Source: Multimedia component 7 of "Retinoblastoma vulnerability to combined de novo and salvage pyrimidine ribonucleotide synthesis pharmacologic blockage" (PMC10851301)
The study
The authors treat cultured human retinoblastoma cell lines with brequinar (BQ), an inhibitor of DHODH in the de novo pyrimidine pathway, and dipyridamole (DP), a nucleoside uptake inhibitor used to block the salvage pathway, alone or together, and follow the cells over time.

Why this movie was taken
It shows Y79 cells, which grow non-adherently in suspension, given 1 µM BQ + 1 µM DP the day after seeding in a 96-well plate. A separate movie shows Y79 cells with vehicle (DMSO). Single panel, IncuCyte S3 phase contrast, 20x, grey scale; no fluorescent marker is visible in the two frames seen. One image every 4 h for 6 days; the printed clock runs from 0d 0h 0m to 6d 0h 0m, and imaging began about 40 min after drug addition. Field 0.88 x 0.65 mm, scale bar 200 µm. The black strip at right and the "clideo.com" text are video-editing marks.

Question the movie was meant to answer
What happens to the appearance, arrangement and number of Y79 cells over 6 days with both drugs present?

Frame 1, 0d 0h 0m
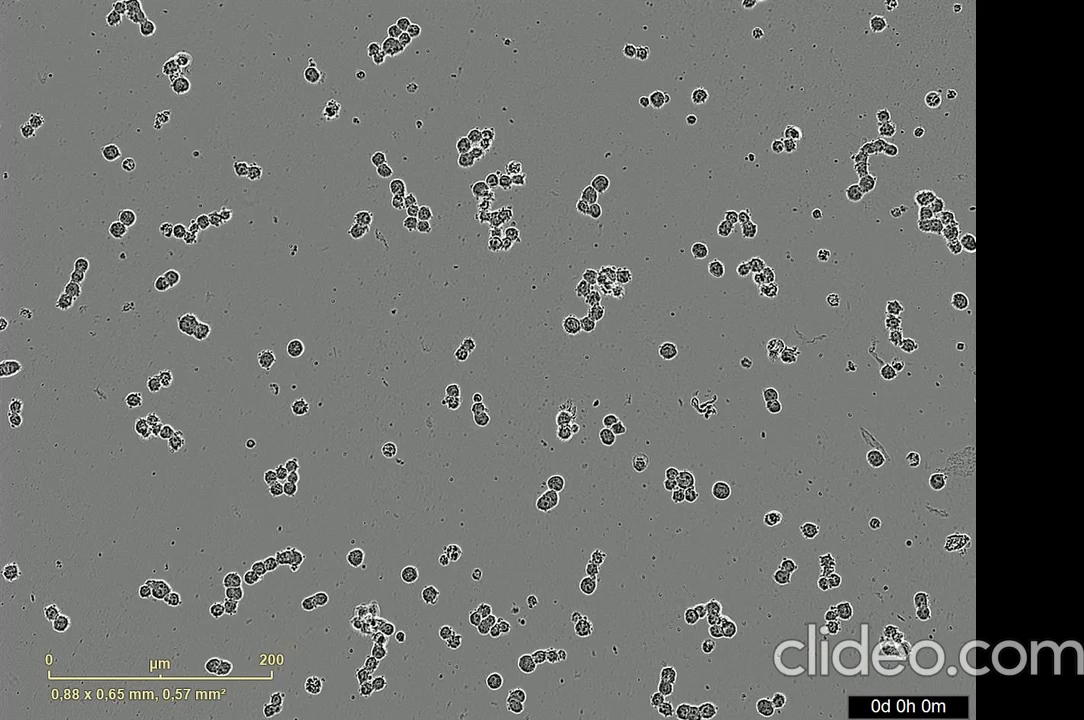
Y79 cells are retinoblastoma cells that grow in suspension, holding onto one another rather than spreading on plastic. Here they are round and roughly 10-15 µm across, lying singly, in pairs or in short chains and loose clusters of up to a dozen or so, with most of the floor empty. In untreated Y79 cultures, division and cell-cell adhesion normally build such groups into larger clumps.

Each division needs UTP and CTP for RNA, their deoxy derivatives for DNA, and UDP-sugars and CDP-lipid precursors for glycans and membranes. Cells make pyrimidines de novo, with DHODH in the inner mitochondrial membrane oxidising dihydroorotate to orotate, or salvage uridine imported through equilibrative nucleoside transporters. Brequinar blocks the first route and dipyridamole the uptake feeding the second, so the movie tests whether these cells can keep multiplying when both are restricted.

About 40 minutes after dosing, existing nucleotide pools have probably not run down far enough to change cell form, so I read this as the baseline. Many cells have smooth, intact outlines; others are knobbly with small blebs, and a few shrunken bodies and fragments are probably cells lost during seeding. Some touching or elongated pairs may be dividing, but one frame cannot separate division from adhesion.

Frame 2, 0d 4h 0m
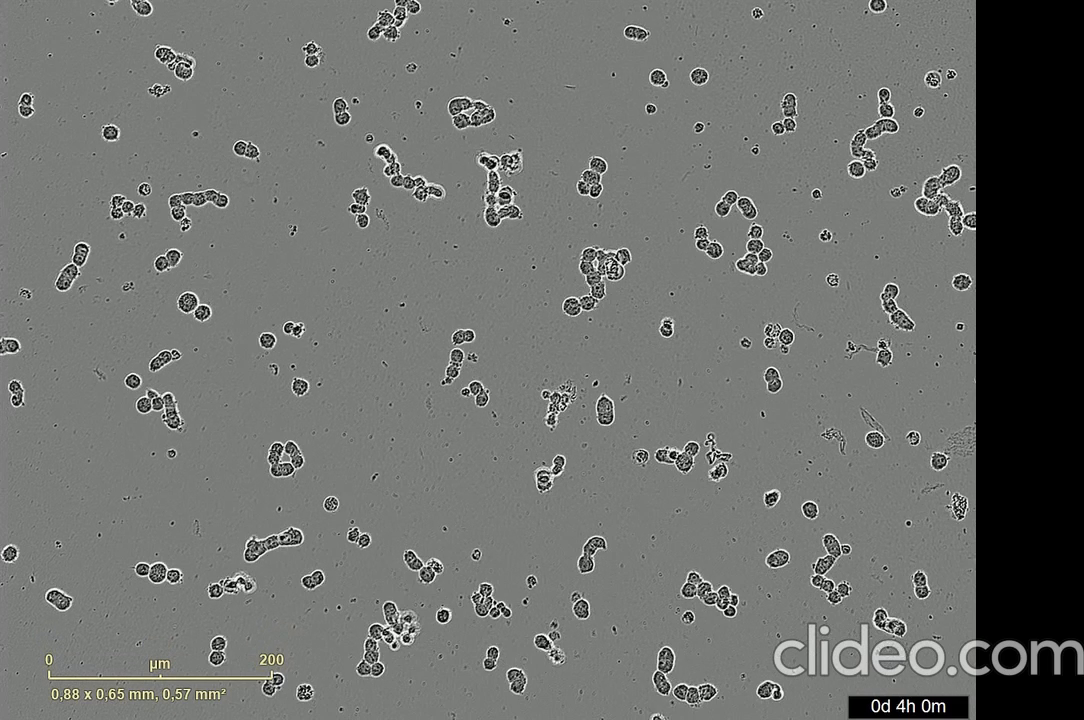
The Y79 cells are pulling their neighbours into closer contact. Chains that were strings of separate beads now have smoother shared outlines and broad, flattened contacts, and one group of six has tightened into a ring around a small gap. Cadherin-type adhesion with cortical actomyosin tension would produce such compaction within hours, though no adhesion protein is labelled here. Many knobbly cells are smoother too, so much of the earlier surface blebbing was probably reversible, perhaps a legacy of handling at seeding.

Some cells look damaged: one small group beside debris is blebbing so violently that it looks fragmented, and a few clusters now contain pale, swollen or ragged bodies. Because some cells looked damaged at baseline, I cannot assign this to the drugs, and blebbing alone does not establish death.

A few cells are probably dividing. At least two cells that lay alone are now touching pairs, and one isolated pair has become about four smaller cells, which adhesion without incoming neighbours would not produce. UTP and CTP may already be falling, but cells already committed to mitosis evidently still finish it, and adhesion and shape control still work.

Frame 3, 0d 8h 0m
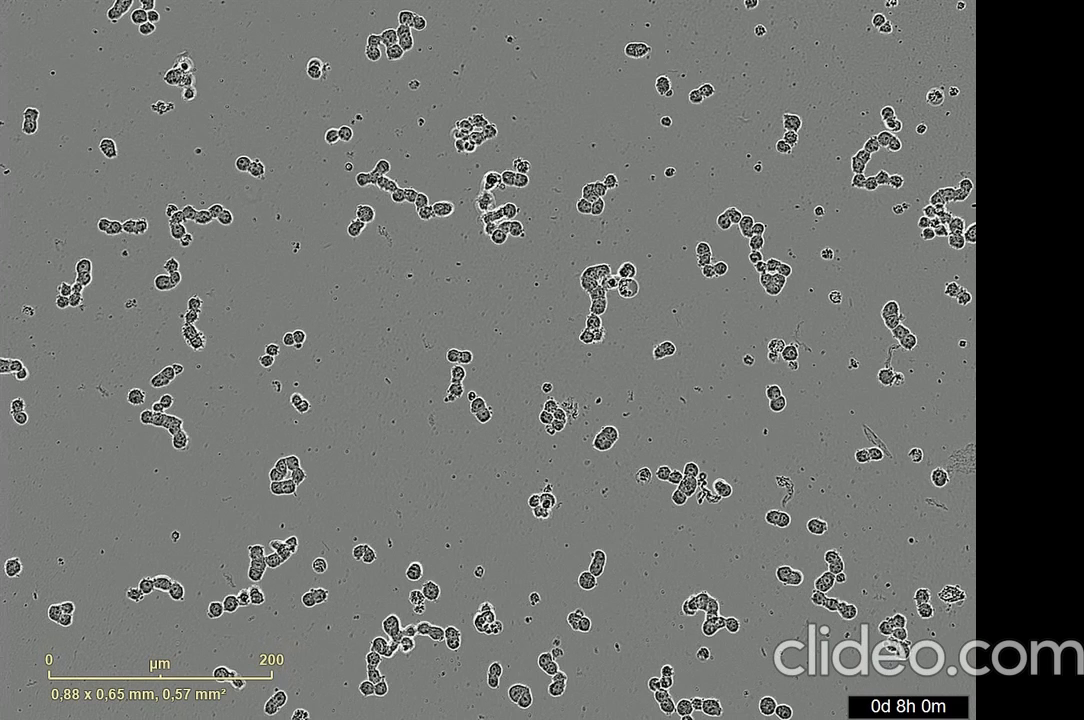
The Y79 cells are still remodelling their contacts, and some are probably dividing. Several isolated cells now form tight doublets with no obvious neighbour to have joined them, so division fits better than adhesion, although a 4 h gap hides the cleavage itself. Cells that had already replicated their DNA, or still held enough nucleotide, could finish mitosis under both drugs, so this does not show that the block has failed.

Adhesion is also building longer assemblies: two nearby groups now form one continuous chain. Compaction is not one-way, since one tight cluster has loosened into rounded, knobbly cells while the ring persists.

The violently blebbing group beside debris now shows about five rounded cells, so some probably recovered or arrived from nearby. Death may continue at a low level: one cell has ballooned into a clear sphere with its contents pushed aside, suggesting membrane failure, but drug cause remains unproven.

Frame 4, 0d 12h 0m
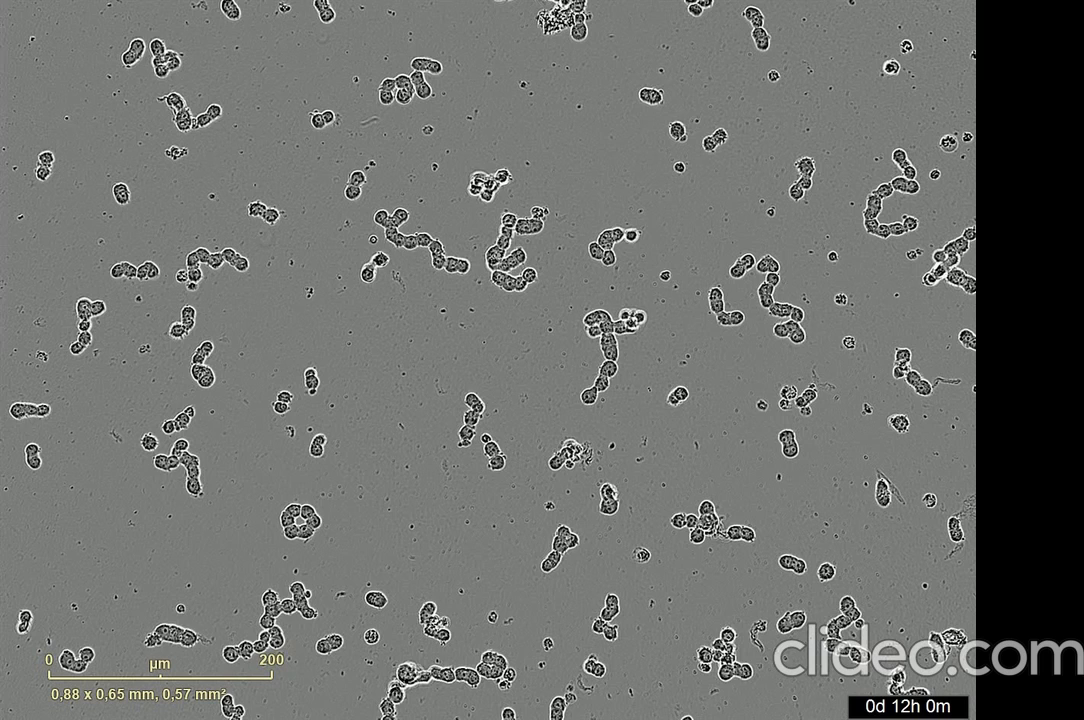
The Y79 cells are completing a burst of divisions while restoring contacts and reshaping their groups. Of nine cells followed from lying alone at the start, eight are now touching doublets, and in one part of the field about 37 cells have become about 50. No cleavage was caught in the 4 h gaps, but so many lone cells pairing with no incoming neighbour fits division far better than adhesion. These cells had probably entered or finished S phase before pyrimidines became limiting, so they could divide on existing nucleotide.

A knobbly cluster has become a smooth short chain, and loose groups containing pale bodies have drawn into continuous strings, which strengthens the view that much of the blebbing is reversible. Adhesion is being rearranged as well as tightened: one long chain has shed a doublet, while the ring persists as six distinct, rounder cells.

Death remains local. Where the ballooned cell lay, several small bright bodies now sit on the end of the chain; they could be its collapse or overlapping cells lifted out of focus. In the debris-bearing group, a smooth doublet sits against ragged material, so survival there looks only partial.

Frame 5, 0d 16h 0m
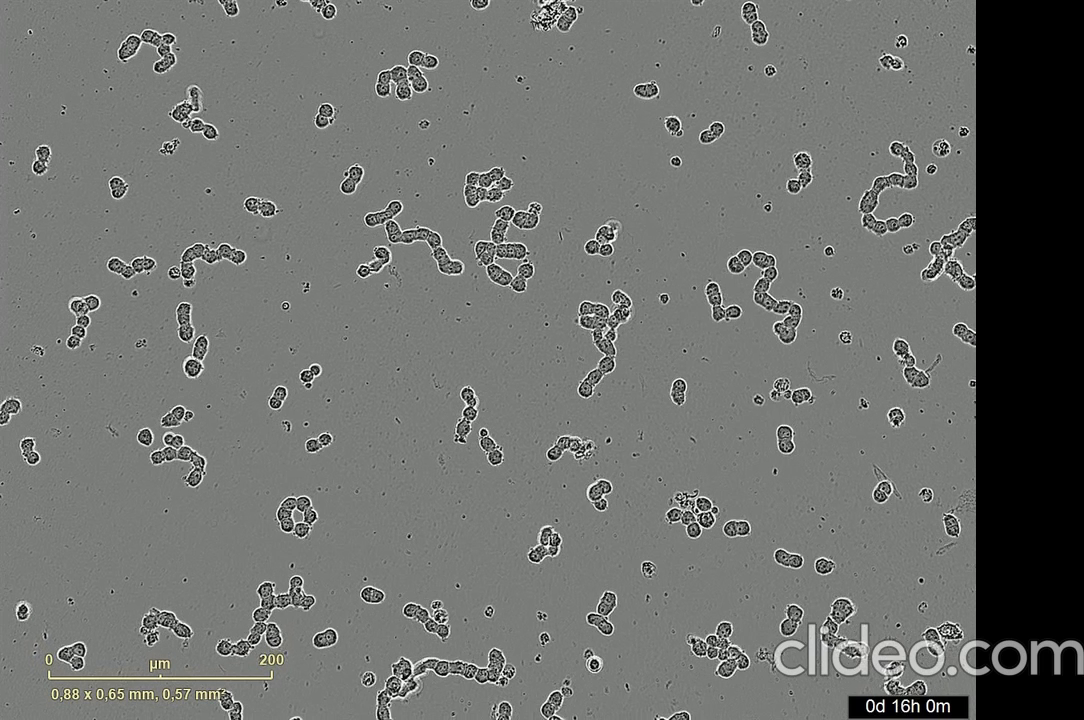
The Y79 cells still have enough energy and cortical control to round up and then re-adhere. A refractile, heavily blebbed cluster has spread back into a compact sheet of about seven cells with flat contacts, strong support for reversible blebbing. Separate groups also keep joining: a doublet has fused with a neighbouring cluster into one arched chain. Elsewhere a doublet has come free and the ring is loosening, so adhesion remains dynamic.

Death stays scattered and hard to call. One group of five shows about three clear cells beside a pale, blurred form, which could be a swollen cell or one tilted up out of focus. On the branched chain, smooth-edged cells now occupy the arm where small bright bodies lay, beside a faint pale rim, so those bodies were at least partly living cells seen at an angle.

The burst of division has slowed: the new doublets have stayed doublets, and their outlines are enlarging a little, as expected of daughters growing in interphase. Whether they can copy their DNA again is the real test of pyrimidine supply, and 16 h is too early to tell.

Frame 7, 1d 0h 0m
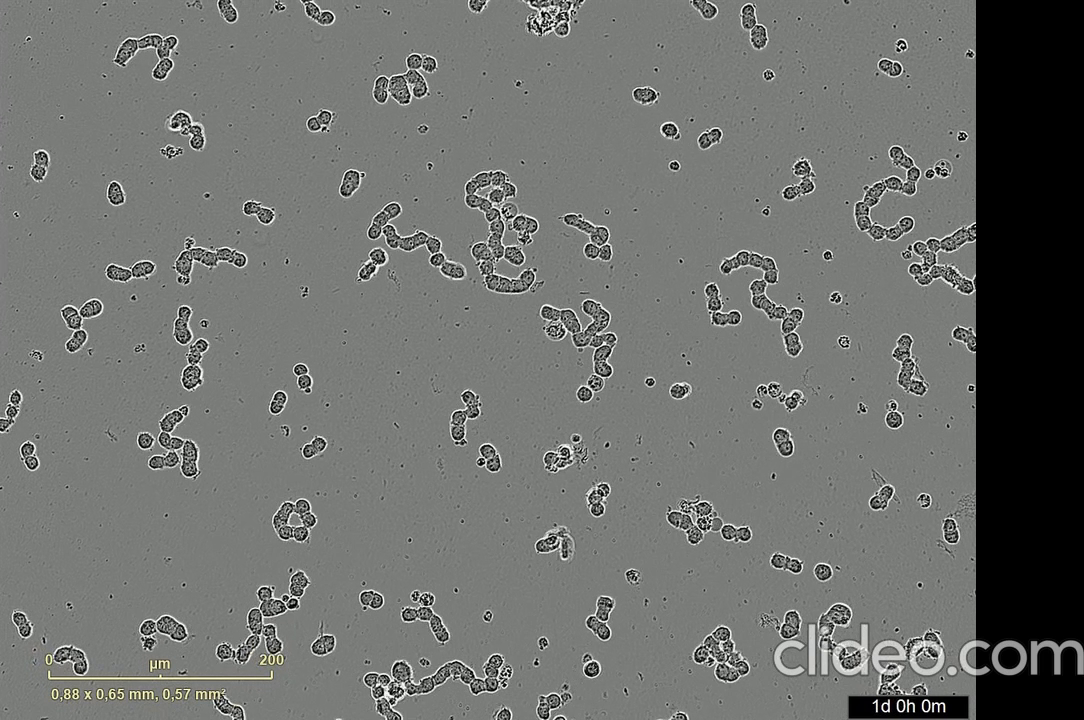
The Y79 cells still control their shape and adhesion a day into treatment, and existing groups are still joining. The seven-cell sheet loosened into rounder cells, then its cells spread and linked with the branched chain beside it, forming one long, winding assembly. This again favours reversible rounding over irreversible injury. The ring also persists.

The pale form beside three cells has resolved into an intact elongated arm, so it was a cell tilted out of focus. Other cells are failing more convincingly: a pale, ballooned cell beside the central branched chain has become granular, and a smooth, nearly featureless sphere persists in the debris-bearing cluster. Swelling and loss of internal contrast suggest membrane failure, but the drugs are not proven responsible. Two small groups look more ragged, which may yet reverse.

Both joining and division have enlarged the groups. Cells now cover about a quarter more area than at the start, mostly from the divisions of the first 12 h plus enlargement of the daughters. Few new doublets have appeared since, so pyrimidine shortage may be slowing S phase, but daughters in normal interphase would look the same.

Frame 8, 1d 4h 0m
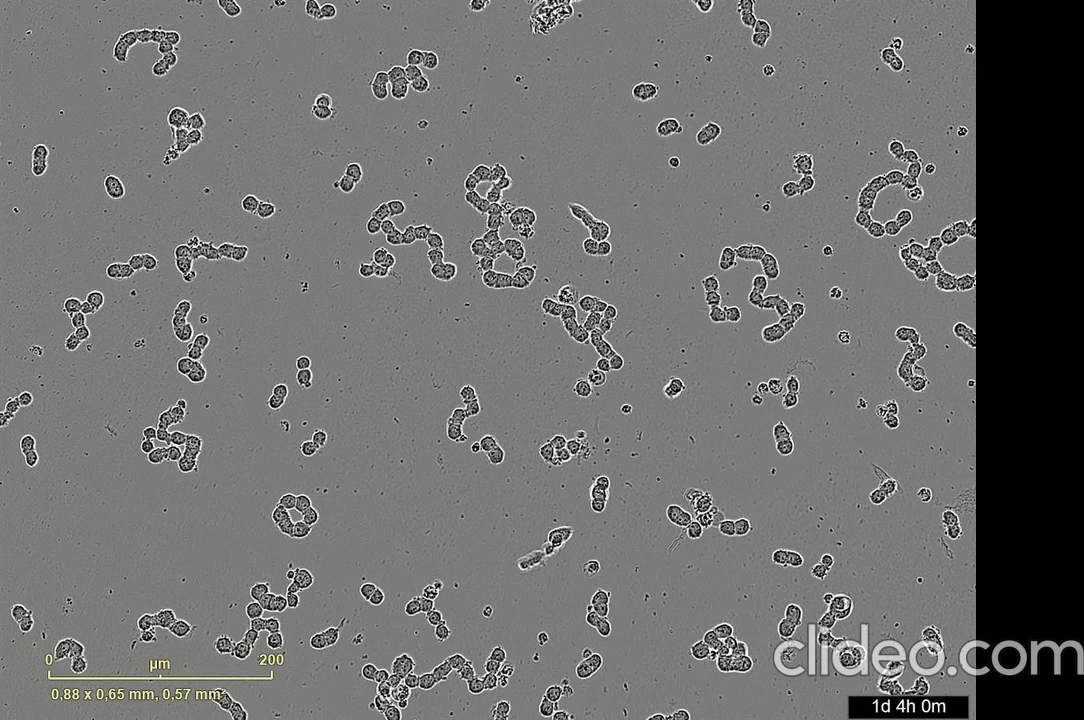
The Y79 cells are still pulling into closer contact, and a few are still dividing, so cortical tension and adhesion hold up after 28 h. Arms of the central branched assembly now enclose a gap, a chain at the field edge has curved into another open loop, and the six-cell ring persists. Two isolated cells have become doublets, including the last of the lone cells followed from the start, which stayed single for a full day. Cleavage is unseen, but late division from one slower cell fits well.

At least two of the ragged groups now show distinct, rounded cells with cleaner outlines, so that raggedness was largely reversible.

One death call is stronger: the ballooned cell on the central assembly has shrunk to a small granular remnant, as expected after membrane rupture. The featureless sphere in the debris-bearing group has also faded, while its neighbours have compacted into a smooth pair. Such scattered loss cannot yet be attributed to pyrimidine shortage.

None of the doublets formed on the first day has become four. Slowed S phase would delay the second round in this way, though normal cycling could not yet be excluded.

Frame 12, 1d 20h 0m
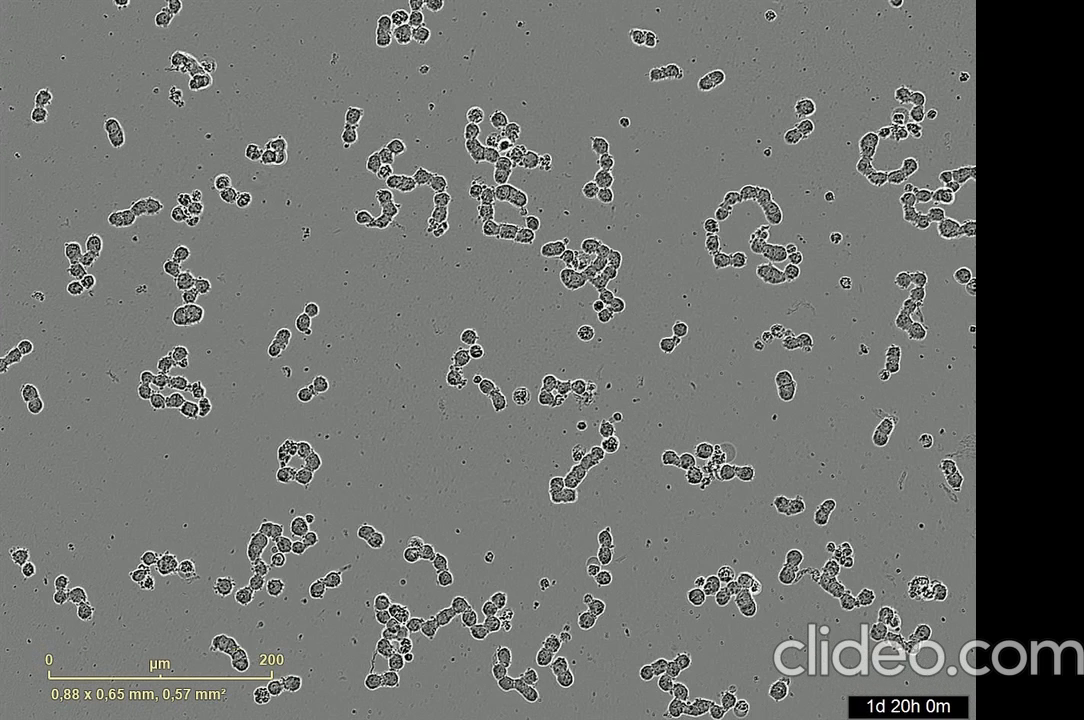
The Y79 cells are still joining and reshaping, but some are now breaking into small rounded bodies, which looks like apoptosis. Adhesion worked first: two neighbouring chains merged into one arch, and a doublet linked with the elongated cells beside it to form a long chain. Later, a swollen, vacuole-like cell on a branched chain gave way to a cluster of small bodies that has persisted for at least 4 h. Similar knobbly bodies now occupy one side of the six-cell ring and a segment that has split from its chain. Some of these changes are recent and may prove to be reversible blebbing.

The first round of division has not been followed by a second in the cells that can be followed. Doublets that arose from lone cells on the first day are still doublets at 44 h, yet the clearest have enlarged by roughly a quarter to a half, and the ring has widened without gaining clear new members. Growth without division fits cells stalled before or within S phase by pyrimidine shortage, and in other cells such replication stress can trigger apoptosis; slow cycling remains possible. One doublet tipped on end, looked single, then reappeared as two, so any one count can mislead, but the pattern holds across the others.

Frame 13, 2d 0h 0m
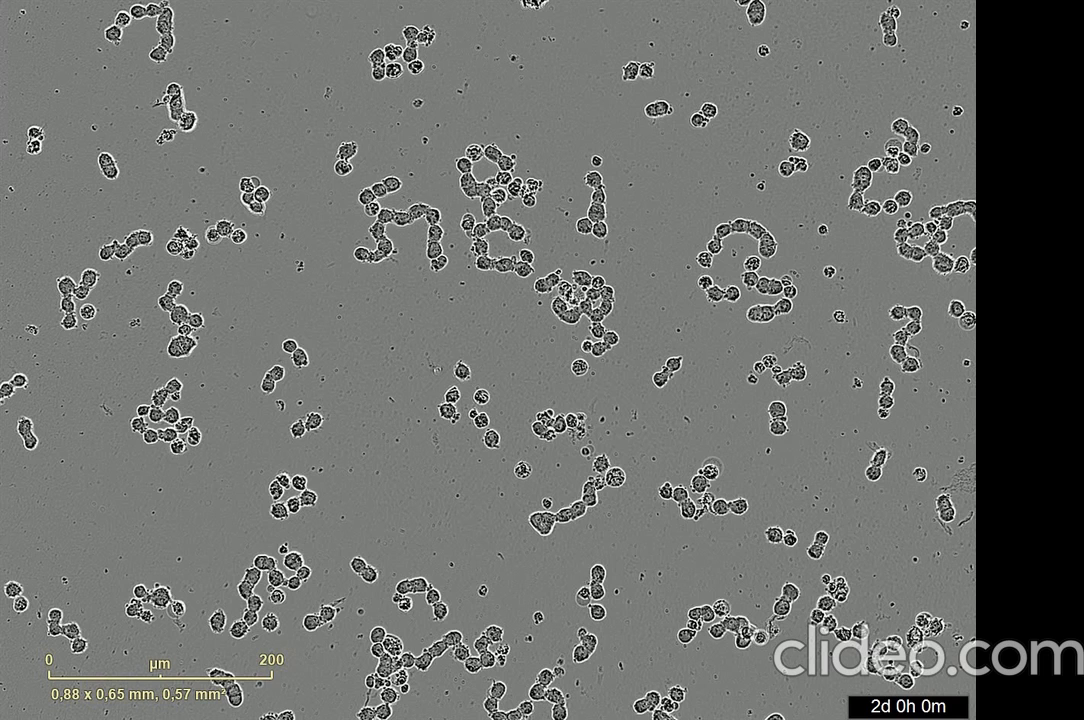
The Y79 cells are now losing neighbour contacts faster than they form them in several groups, as individual cells round up. Two adjoining chains near the field centre have come apart into knobbly singles and small pairs, the large arch has broken near one end, and a smooth doublet has become two spheres joined by a narrow, blebbed contact. Higher cortical tension or weaker adhesion could do this, but earlier rounding reversed, so it is not yet a death signal. Adhesion still works locally: three cells at one chain tip have compacted into a single smooth mass.

At the other end of that chain, a granular cell has enlarged into a sphere. Early swelling, mitotic rounding and growth without division all remain possible. Pale, balloon-like membranes persist beside granular cells in two groups, suggesting lasting membrane damage there.

Cell number now stands roughly a third to a half above the start, and cells cover about 45% more area, nearly all of it gained through one early round of division followed by growth. The daughters have not divided again by 48 h, consistent with pyrimidine-limited S phase, though this movie alone cannot attribute that to the drugs.

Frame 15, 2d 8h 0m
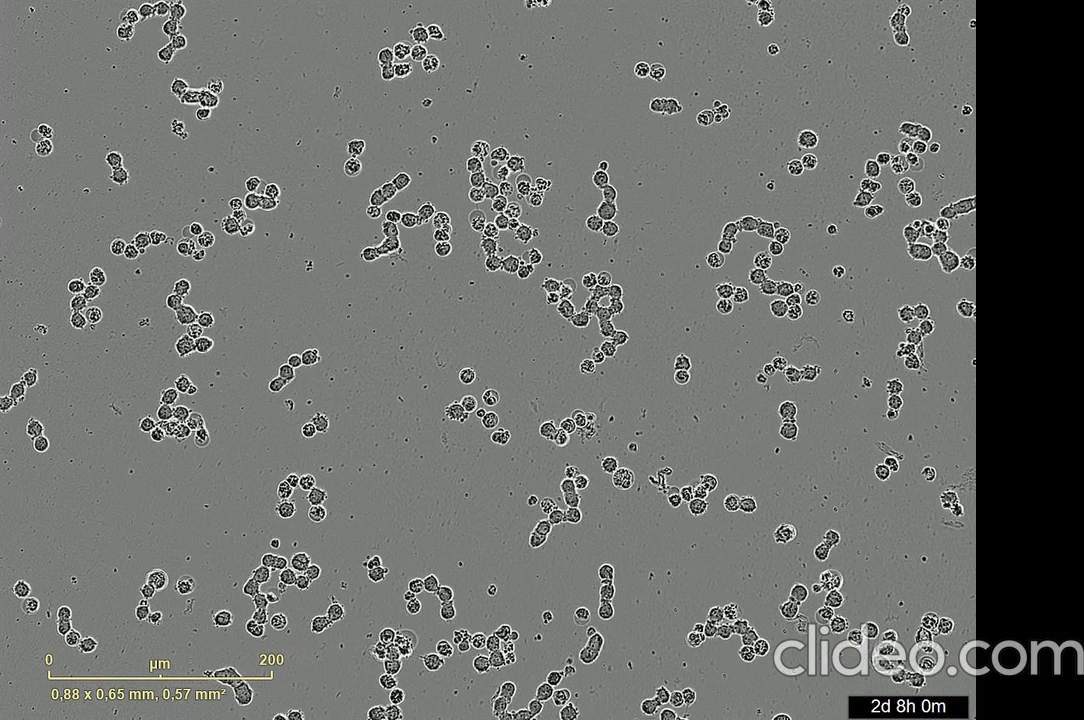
The Y79 cells are losing flat contacts and rounding up across much of the field, while more of them balloon. The long-lived six-cell ring has opened into an arch, the central branched assembly has broken into rounder, knobbly cells, and the smooth mass at the chain tip has lengthened and resolved into distinct cells. Weaker adhesion or stronger cortical contraction could explain this. Four cells have nonetheless linked into a new chain, so adhesion has not failed everywhere.

The enlarged granular sphere has left its chain and stayed round for 8 h, which makes ordinary mitosis unlikely. Swelling, growth without division or mitotic arrest remain possible.

Pale balloons now adjoin granular bodies in several groups, and one knobbly cluster has given way to a large, clear-rimmed sphere, suggesting membrane failure, probably after apoptosis. The cell-covered area has stopped increasing just as this rounding spreads. Pyrimidine starvation could be stalling S phase after the first division and stressing the daughters, but that remains inference.

